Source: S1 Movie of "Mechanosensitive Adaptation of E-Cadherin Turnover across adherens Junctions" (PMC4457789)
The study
The authors grow confluent layers of MDCK cells (a dog kidney epithelial line) and use photobleaching (FRAP) to study how E-cadherin, the adhesion protein of adherens junctions, is exchanged at contacts between neighbouring cells, with and without mechanical perturbation.

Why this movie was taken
It is an example of the basic single-colour FRAP experiment, in cells with no mechanical perturbation. The cells stably express E-cadherin-GFP (shown in grey), which marks the cell-cell junctions. A two-photon laser bleaches diffraction-limited spots (about 0.5 µm wide in the focal plane, 200 ms pulse) in different junctions; white arrows mark the spots. Imaging is wide-field fluorescence at 37°C. Single panel, 45.5 x 35 µm (about 0.2 µm per pixel), total duration 15 min. No clock or scale bar is visible in the first and last frames; the frame interval of this movie is not stated and may not be constant, and the exact frame of bleaching is not given.

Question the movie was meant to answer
What happens to the E-cadherin-GFP signal at and around each bleached spot over time, and is it alike at different junctions?

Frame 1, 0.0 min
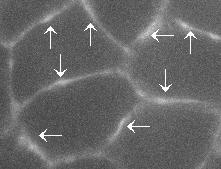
These MDCK cells form a closed epithelial sheet in which each cell adheres to its neighbours through E-cadherin. From other work, E-cadherin molecules on facing membranes bind one another, cluster sideways within each membrane, and couple through β- and α-catenin to cortical actin. A junction can keep its shape while its molecules are replaced, either by diffusion along the membrane or by endocytosis and delivery of new protein. Bleaching destroys the GFP fluorescence but should leave the E-cadherin in place, so refilling of a dark spot will report exchange of bleached for fluorescent molecules. A spot that stays dark would point to a pool held in place over these minutes.

The sheet appears intact and not yet bleached: E-cadherin-GFP outlines polygonal cells, and none of the eight marked contacts has a distinct dark gap. E-cadherin is already uneven, with brighter stretches along several contacts, including some marked sites, and dimmer ones between them. These stretches may be denser clusters. The broad, hazy contacts are probably membranes that tilt or lie out of focus, since wide-field imaging sums light through depth, so brightness alone cannot rank junctions by E-cadherin density. Cell interiors are dim, so any intracellular pool is not resolved here.

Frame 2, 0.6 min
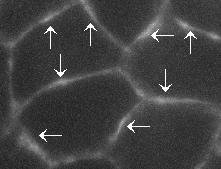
The junctions hold their E-cadherin through this first interval, and the sheet keeps its architecture. The cell corners and contacts stay essentially in place, and the denser stretches at or beside the marked sites persist, so these accumulations last longer than the interval. That fits clusters stabilised by adhesion and actin, although a steady cluster can still be swapping molecules, which unbleached GFP cannot reveal.

No marked contact shows a dark gap, so the junctions still carry their full unbleached E-cadherin-GFP and there is no recovery to read yet.

A diffuse light over the whole field falls by about the same amount in every cell, while the junctions keep the same height above it. Weaker illumination would have dimmed the junctions too, so E-cadherin is neither leaving the contacts nor being bleached noticeably. The falling light is probably background fluorescence from the medium or the cells that fades under imaging. Two contacts can now be followed more clearly to their cell corners, probably through that lower haze or a slight focus shift rather than new adhesion.

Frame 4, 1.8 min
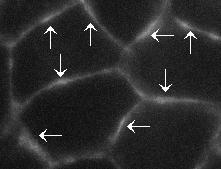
The junctions keep their E-cadherin while the diffuse haze over every cell keeps fading, so the contacts stand out more sharply. If E-cadherin were leaving the membrane for the cytoplasm, the interiors should brighten and the junctions should weaken. Instead the interiors darken evenly and the junction signal above them stays constant, so the imaging light has not bleached E-cadherin-GFP appreciably. Loss of background fluorescence remains the likelier cause.

The denser stretches at the marked sites remain, which strengthens the case for long-lived accumulations but still says nothing about how fast their molecules exchange. No marked contact shows a bleached gap, so recovery cannot be read yet.

The cell corners hold their positions to within about 0.1 µm, and the slanting contact below the central corner keeps its shallow bend. Tension along these contacts therefore looks balanced over this interval.

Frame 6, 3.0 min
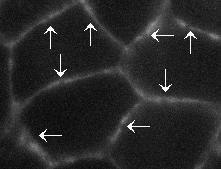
The laser has now destroyed GFP at all eight marked sites. The E-cadherin-GFP pattern is intact at 2.4 min, and by 3.0 min each mark has a compact dip, while the rest of every contact is unchanged. On six contacts about a third or more of the local signal is gone, over a stretch that looks roughly 1 µm long as imaged. The loss is smaller, about a fifth to a quarter, on the lower-left contact and on the contact running down to the central corner. Most marks sat on dense E-cadherin, so the two contacts of the upper-left cell lose their bright stretches and the dense patch at the upper-right mark is cut at its edge.

Simultaneous loss confined to the marks fits destroyed GFP rather than dispersing clusters or endocytosis, and the corners stay put, so E-cadherin and adhesion are probably intact.

The dips are partial, probably because wide-field light from unbleached membrane above and below fills them, although very fast exchange before this frame could contribute. Recovery can be followed from here, with each junction judged against its own starting depth.

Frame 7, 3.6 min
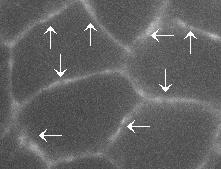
E-cadherin-GFP has barely begun to refill the bleached spots. Relative to their flanks, most dips are only a few per cent shallower than at 3.0 min, including those on the long right-hand and slanting contacts. Such changes are no larger than the variation at unmarked stretches. The right-hand dip merely looks merged because the haze has returned. Little refilling in the first interval argues that most bleached E-cadherin is not freely diffusing, since a free membrane protein should blur so small a spot within seconds.

The upper-right contact has a long dim gap, but only the part at the mark is bleached. The stretch beyond it was already sparse in E-cadherin before the pulse.

All the cell interiors brighten together while the unmarked junctions keep their height above them. This is diffuse background light returning, not longer exposure or E-cadherin internalisation.

The short contact near the centre moves sideways by a few tenths of a micron, and several other corners shift by 0.1 to 0.4 µm after holding still through the earlier frames. A longer time step here would explain both this movement and the returning light, so the earlier frames were probably more closely spaced than their labels suggest.

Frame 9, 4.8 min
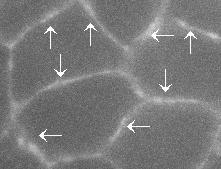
The slanting contact now refills clearly. Its E-cadherin-GFP at the mark climbs from about two-thirds to over four-fifths of its unbleached level relative to the flanks. The long right-hand contact and the long contact below the upper-left cell gain only a little and remain about a quarter short. The upper-right contact has hardly changed at its mark, and the lower-left contact still looks beaded. Recovery is therefore probably uneven between junctions, and it is not yet complete anywhere. Differences in the fraction of E-cadherin held in adhesive, actin-linked clusters, or in the supply from neighbouring membrane and vesicles, could produce this. Uneven flanks could add to it.

The cell interiors brighten slightly again while the junctions keep their height above them, so this is still diffuse light rather than internalised E-cadherin.

The short central contact straightens briefly and then bends again, and stays a few tenths of a micron to one side of its starting line. A hazy link remains below its upper neighbouring corner, supporting a tilted or defocused membrane there rather than lost adhesion.

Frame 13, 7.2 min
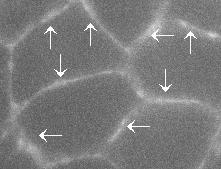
E-cadherin-GFP keeps refilling slowly, and unequally, rather than reaching a common plateau. The slanting contact rises to nearly nine-tenths of its unbleached level relative to its flanks. The long right-hand, upper-right and long left-hand contacts creep up to about three-quarters, and the outer upper-left contact shows no further gain. On the upper-right contact the remaining deficit lies at the edge of a dense patch, beside a stretch that was sparse from the start.

In other epithelial cells about 40% of junctional E-cadherin was mobile, with a half-time near 40 s, and this slowness depended on binding (PMC4728362). Roughly half of the immobile protein there was trapped without adhesion. A persistent deficit here may therefore combine adhesive, actin-linked E-cadherin with molecules merely corralled by the cortex.

The lower-left contact keeps its beads to 6.6 min, then looks broader and smoother, while its lower corner moves outward by about 0.6 µm. Membrane tilt or defocus could explain that as well as exchange, so I would not count it as recovery. The short central contact bows sideways by a further 0.3 µm or so. These are small, slow adjustments, with no neighbour exchange.

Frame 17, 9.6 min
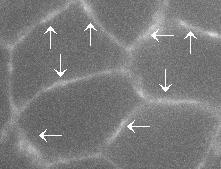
The slanting contact approaches its plateau, with E-cadherin-GFP at the mark now only about 5% short relative to its flanks. The long left-hand contact continues to fill slowly, to about four-fifths. The long right-hand and upper-right contacts scarcely change and still fall short at their marks, more than six minutes after the pulse by the labels. That persistence fits a slowly exchanging E-cadherin pool held by adhesion, actin or cortical corrals. Unmarked stretches now vary by a tenth or more as the contacts shift, so small differences between sites are not secure.

The unbleached bright end of the upper-right contact keeps its place and brightness, so this cluster outlasts the experiment so far without spreading along the membrane.

The lower-left contact stays broad and patchy, which supports membrane tilt or defocus over recovery there. Above it, the left-hand three-cell corner slides by about 0.4 µm toward that contact, a small junctional adjustment. The hazy link between the two central corners persists, so those cells probably remain joined along a tilted membrane.

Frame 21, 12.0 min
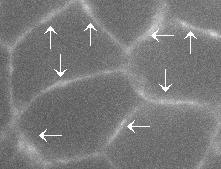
E-cadherin-GFP changes little at the bleached spots, with only slight further filling. The slanting contact stays close to its flanks. The long left-hand contact edges up to a little over four-fifths of its unbleached level, and the right-hand contact sits near four-fifths. The upper-right contact stays dimmer at its mark than at its bright end about nine minutes after the pulse by the labels. Part of that step is natural, because the stretch just beyond the mark was already sparse. The mark itself lay at the edge of a dense patch and is still short of its own starting level, so slow or trapped E-cadherin remains the better explanation there.

The bright end keeps its position, consistent with adhesive and actin-linked anchoring even if its molecules exchange.

The left-hand three-cell corner keeps sliding, by another half micron, and has now moved over 1 µm in a steady direction since the start. The sheet is therefore not mechanically still, and uneven cortical tension probably draws this corner along. The short central contact looks hazy, but its lower end keeps most of its brightness and its corners barely move, so membrane tilt or defocus is likelier than E-cadherin removal.

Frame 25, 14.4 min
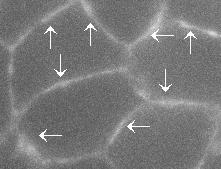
The junctions finish close to steady state, with most bleached spots partly but not fully refilled. The slanting contact remains the closest to its unbleached level at about nine-tenths, while the long left-hand and right-hand contacts stand near 85%, relative to their flanks. The upper-right mark has gained slightly, to about four-fifths, so E-cadherin there is exchanging slowly rather than being wholly trapped. The outer upper-left contact remains about a quarter short, little changed since the early minutes. Recovery was probably unequal, although unmarked stretches also change as the contacts tilt and shift, so an exact mobile fraction cannot be assigned to each.

The dense unbleached cluster on the upper-right contact still holds its place.

The upper central corner drifts by about 0.3 µm away from the corner below, and the slanting contact bows by 0.2 µm or so. The left-hand corner moves only a little further. Small imbalances in cortical tension could do this without neighbour exchange. The short central contact stays broad and keeps its bright patch at the lower end.

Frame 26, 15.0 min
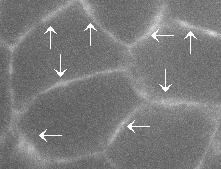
The junctions change little in the last half-minute, and E-cadherin-GFP remains continuous through the marks on the long right-hand contact and the slanting contact. The right-hand contact looks slightly broader and more blurred. A small focus shift is likelier than a late burst of E-cadherin exchange or dispersal of a cluster. The cell corners stay nearly in place, and the sheet remains closed.

Over the whole movie, E-cadherin exchanges at several sites over minutes while the junctions and their densest clusters persist. Most spots refill only in part, most clearly on the slanting contact and least on the outer upper-left one. Membrane diffusion and vesicle traffic could both supply fluorescent molecules, and these frames cannot separate them. The ranking of junctions remains tentative, because the contacts tilt and shift and the spacing of the frames around the pulse is uncertain.

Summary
MDCK cells form a closed sheet held together by E-cadherin. From other work, E-cadherin binds across the contact, clusters within each membrane and couples through catenins to actin, so a junction can persist while its molecules are exchanged by diffusion and vesicle traffic.

From 0.0 to 2.4 min the contacts kept their E-cadherin unchanged. By 3.0 min the laser had destroyed GFP at all eight marks, taking about a third or more of the local signal on six contacts and less on the other two, with the rest of each contact spared. Little refilled by 3.6 min. The slanting contact then recovered clearly from about 4.8 min, while the long left-hand, right-hand and upper-right contacts filled slowly and were still incomplete at 15.0 min. The outer upper-left contact gained least.

The sheet stayed closed. The corners held still until 3.0 min and then drifted, most by about 0.5 to 0.8 µm, and by about 1.5 µm at two on the left. The light over the cell interiors fell and returned while the junctions kept their height above it, so it was diffuse background rather than internalised E-cadherin.

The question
E-cadherin-GFP is lost only at the marks and then returns partly, over minutes. Relative to its flanks, the slanting contact rose from about two-thirds of its unbleached level to about nine-tenths. The long left-hand and right-hand contacts reached roughly 85%, and the upper-right about 80%. The outer upper-left stayed about a quarter short. Recovery was therefore probably not alike at different junctions.

In other cultured cells about 40% of junctional E-cadherin is mobile (PMC4728362, PMC3747223), so incomplete refilling is expected. Unmarked stretches also varied late in the movie, and the lower-left, upper central and central-corner contacts were too hazy to judge. The frames around the pulse were probably more closely spaced than their labels suggest, so rates and exact mobile fractions cannot be given.

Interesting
1. The unbleached dense E-cadherin patch at the end of the upper-right contact kept its place and brightness for the whole movie. Actin-linked adhesion may anchor a cluster even if its molecules exchange. I am confident of the persistence, but not of the cause. Bleaching the whole patch, with and without actin disruption or α-catenin loss, would test this.

2. The slanting contact refilled much further than the outer upper-left contact in the same sheet, after a similar bleach. The two may differ in their share of clustered or corralled E-cadherin, or in supply by vesicles. Confidence is moderate for the difference and low for the cause. Repeated bleaching of the same contacts, with and without endocytosis inhibition, would help decide.

3. The left-hand three-cell corner slid by about 1.4 µm, mostly after 6 min, while the contact below it broadened and that contact's lower corner moved outward by about 1.6 µm. This may be a slow adjustment of cortical tension without neighbour exchange, though tilt could contribute. Confidence is moderate for the movement. Laser ablation recoil, myosin imaging and confocal stacks would test the cause.

